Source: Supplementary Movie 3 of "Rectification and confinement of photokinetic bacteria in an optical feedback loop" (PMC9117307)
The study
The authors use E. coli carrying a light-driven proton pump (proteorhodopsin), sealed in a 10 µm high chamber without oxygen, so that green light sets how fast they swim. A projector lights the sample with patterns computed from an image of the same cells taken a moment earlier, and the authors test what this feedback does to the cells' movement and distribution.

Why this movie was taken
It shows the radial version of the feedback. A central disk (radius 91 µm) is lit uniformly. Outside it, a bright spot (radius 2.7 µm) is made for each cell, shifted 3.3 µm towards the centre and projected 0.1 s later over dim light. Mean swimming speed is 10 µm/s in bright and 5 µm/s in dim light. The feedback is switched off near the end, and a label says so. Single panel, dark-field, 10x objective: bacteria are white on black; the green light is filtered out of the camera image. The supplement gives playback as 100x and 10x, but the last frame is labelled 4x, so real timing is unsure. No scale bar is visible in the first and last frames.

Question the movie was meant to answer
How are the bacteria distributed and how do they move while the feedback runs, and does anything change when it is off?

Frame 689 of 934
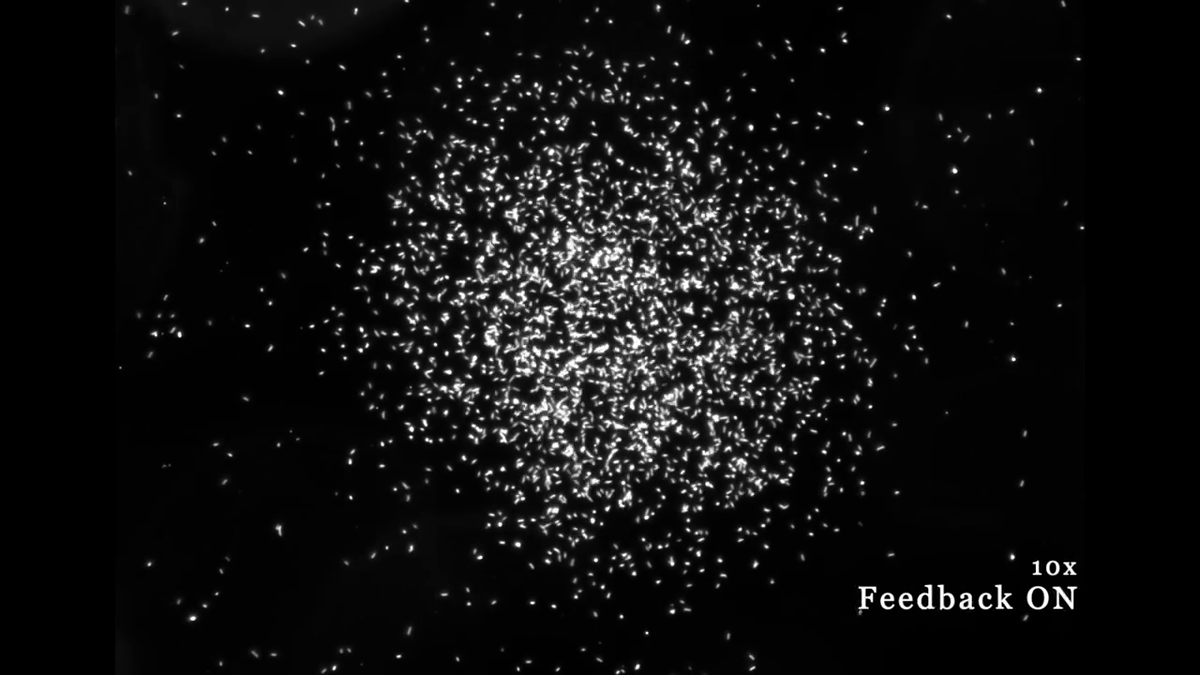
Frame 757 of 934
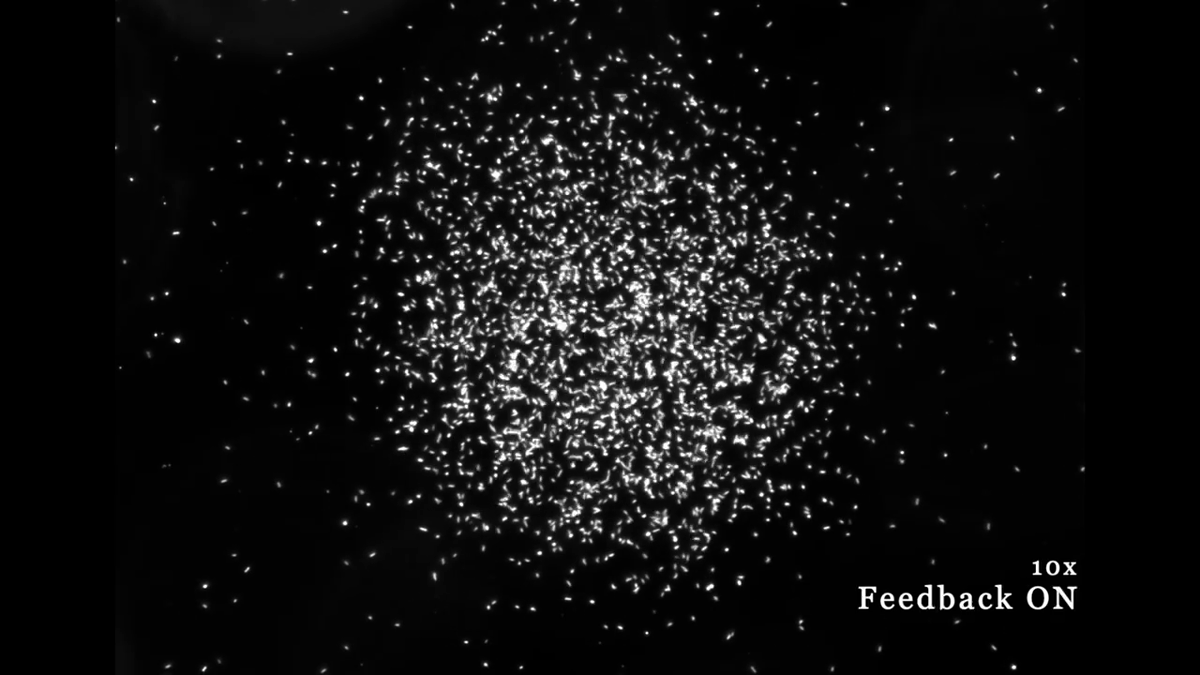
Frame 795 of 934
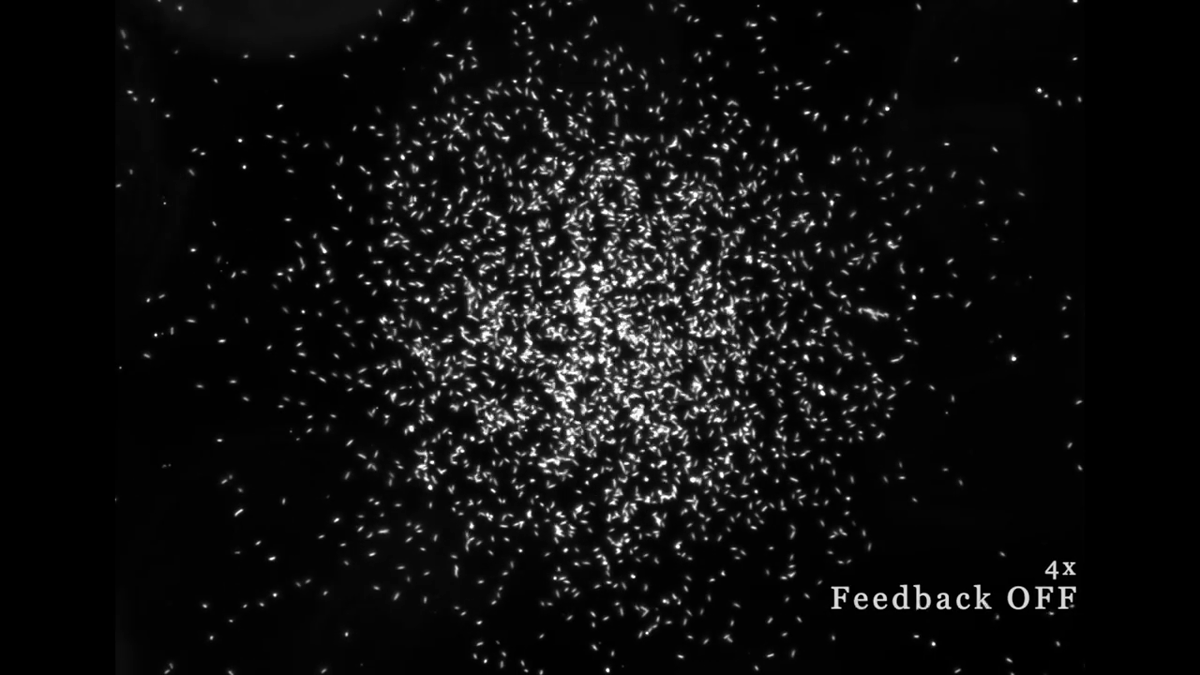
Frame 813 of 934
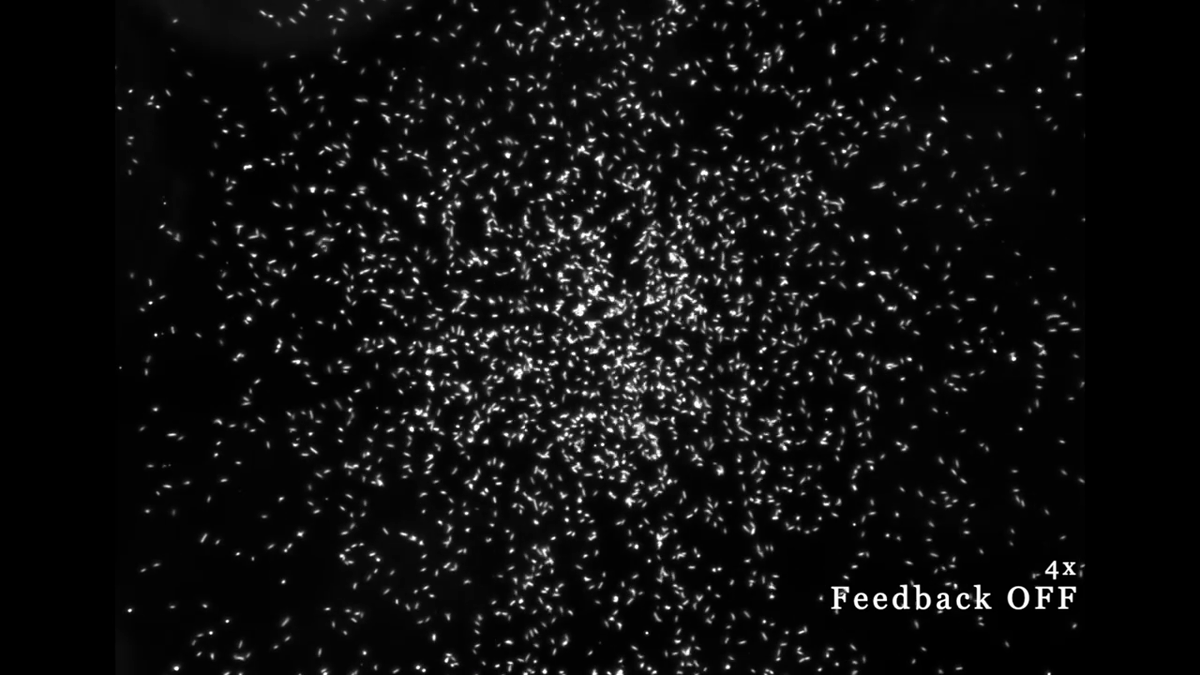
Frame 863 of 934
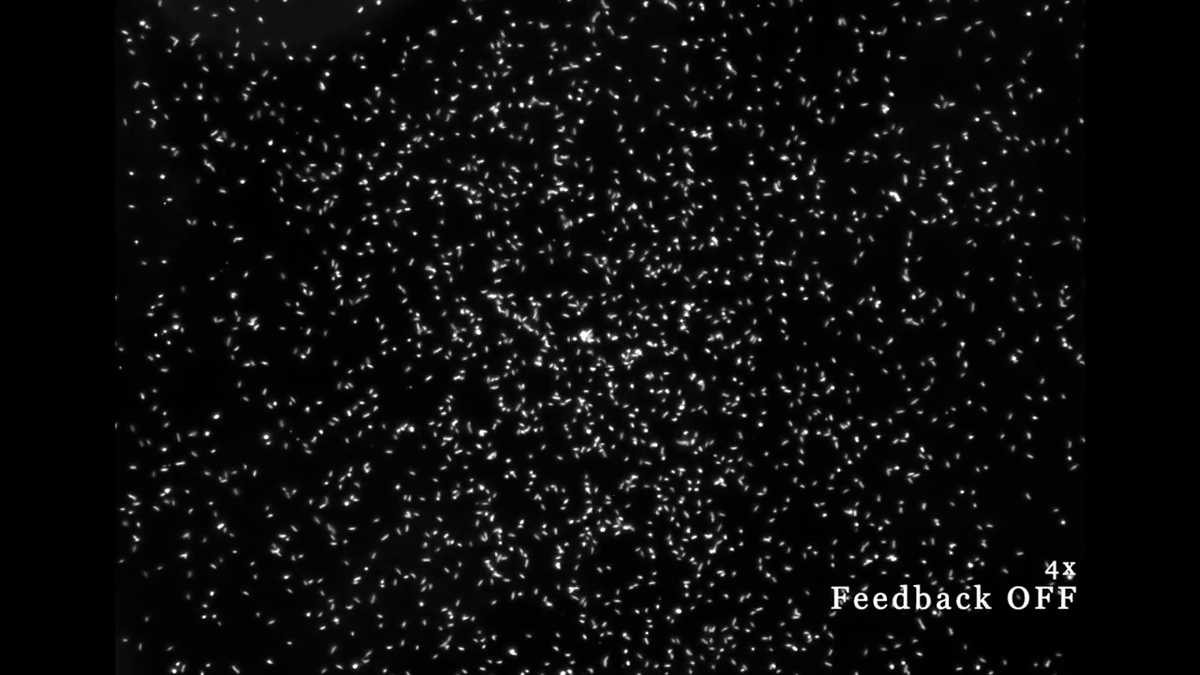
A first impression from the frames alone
The steady rim may store a hidden outward polarity that switch-off releases. Seen: after near-steady frames 543-785 the swarm spreads on all sides within about ten frames of switch-off. Outward swimmers dominate the newcomers outside the old rim, and rods there lie along the radius at 795-825. Earlier notes explained this only as sorting by heading. Inference: if inward cells swim about twice as fast as outward ones and net flux is nearly zero, more rim cells must point outward than inward at any moment. The rim would then be polarized although nothing steers the cells, and dark-field rods hide it because head and tail look alike. Equalizing speeds would turn this imbalance at once into an outward current, adding to ordinary spreading from a crowd.

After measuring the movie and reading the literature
Swarm edge may hold more outward-pointing cells
At the edge of a light-herded swarm of bacteria slightly more cells seem to point outward than inward, as the authors' own theory predicts, but the count in this one movie is only weakly above half, and the spreading when herding stops is fitted equally well by a crowd with random headings.

Two needed tests came out short. Headings in the steady rim (543-785) cannot be read, because kept frames share only stuck cells. And the outward flux after switch-off does not separate stored polarity from plain spreading.

The biology: cells here swim faster towards the centre than away from it. The first reader reasoned that a rim with no net flow must hold more outward than inward cells, and that stopping the feedback releases them.

What was seen is real. The swarm radius is flat until about frame 787-789, then grows. In the first readable pairs 0.66-0.84 of moving cells outside the rim go outward. Rods lie along the radius only after switch-off: alignment beyond 290 px goes 0.005, 0.29, 0.04. The one other testable movie, Movie 2, also shows an outward release.

Late build-up under feedback can be read. Inward steps are longer than outward ones. At 180-230 px the outward fraction is 0.35±0.03 while cells stream in and 0.55±0.03 at zero drift (3324 starting positions). That is 1.7 SE above one half, in one band of one movie. Of five bands, two read above one half; the inner of these is within reach of method bias (isotropic synthetic 0.56), and the two outer bands, still flowing inward, read 0.43 and 0.46. During inflow the method reads 0.31-0.42 where theory expects 0.50, an offset my synthetic data do not reproduce. So the count is weak support; the stronger argument is flux balance with unequal speeds, for which the authors' equation gives 59-64% outward and almost no rod alignment. Steady rods show 0.04, small but slightly above prediction.

The release remains open. From the measured profile, random headings fit as well as stored polarity (chi2 6 against 8-12) when time zero is free; if frame 789 were exactly time zero, random would fit worse (28). Random crowds also sort into an outward majority at their edge within a step or two.

The paper holds the core idea. Its steady state is solved with a heading distribution, and Supplementary Fig. 2 plots it from theory and simulation, 0.23 per radian outward against 0.10 inward. In what I read it is not measured in confined cells nor tied to the dissolution. Fig. 4, which shows this experiment, gives density only. Searches found nothing closer.

Verdict: observation confirmed; hidden polarity likely (about 75%) but already predicted in the source; its part in the release undecided. Full-rate frames with the exact switch-off time would settle it.

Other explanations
1. Ordinary spreading of a crowd with random headings. For: best fit chi2 6, against 8 and 12 for polarized starts, with speed, tumble rate and start time free; random headings sort to 0.59-0.66 outward in the outer bands within one or two steps. Against: at a start exactly on frame 789 random fits worse (28 against 8-12), and the first-pair 0.66-0.71 then exceeds 0.50; but time zero is unknown. A first fit also favoured polarized starts (70-90 against 154), but its starting radius was wrong by about 5 px, so I discarded it. It cannot explain ON-state headings. About 50% that it suffices for the release.
2. Stored polarity plus spreading: equally good fit; about 50%.
3. Measurement bias in the ON headings (merged cells, density gradient, lost slow cells). For: synthetic isotropic 0.56 in the inner band, and the drift-phase offset. Against: at 180-220 px isotropic synthetic reads 0.49±0.02 and polarized 0.61±0.02, and the data 0.55±0.03 (180-230) lie between. About 25% that it explains the excess.
4. Active alignment or steering: steady rods show only 0.04 alignment, and the authors call collisional reorientation very rare. Under 5%.
5. Splice at 787-789: a label and playback change are there, but expansion is smooth for 25 frames and repeats in Movie 2. It affects only time zero.

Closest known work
Nearest, opened: PMC9117307 (the source). Same mechanism, equation and plotted angular distribution. What is left as new is only a weak measurement in real confined cells and the untested link to release.
PMC6092124 (eLife 2018, passages read): photokinetic E. coli with isotropic speed, distribution assumed isotropic; no rim polarity.
PMC5299513 (Sci Rep 2017, passages read): swimmers polarized by torques in activation gradients; here nothing turns the cells.
PMC6154969 (search opening only, not opened): active particles bound by information feedback.
Six literature searches gave no closer hit. Torque-free polarization in motility gradients is, from memory, established theory; a lead, not checked.

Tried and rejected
Headings in frames 543-785: impossible, only stuck cells correlate. First expansion simulation: it favoured polarized starts but began at the wrong radius; redone with a matched estimator. First outward flux as the deciding test: not deciding, because time zero, speed and tumble rate are free. Per-pair maps at r 150-200: errors 0.07-0.35. Double-step pairs left out of ON counts. Disk centre as an isotropic control: too dense. Inner band 130-180 px dropped as evidence after the synthetic bias check. Drift phase as an isotropic control: reads 0.31-0.42, not 0.50, unexplained.

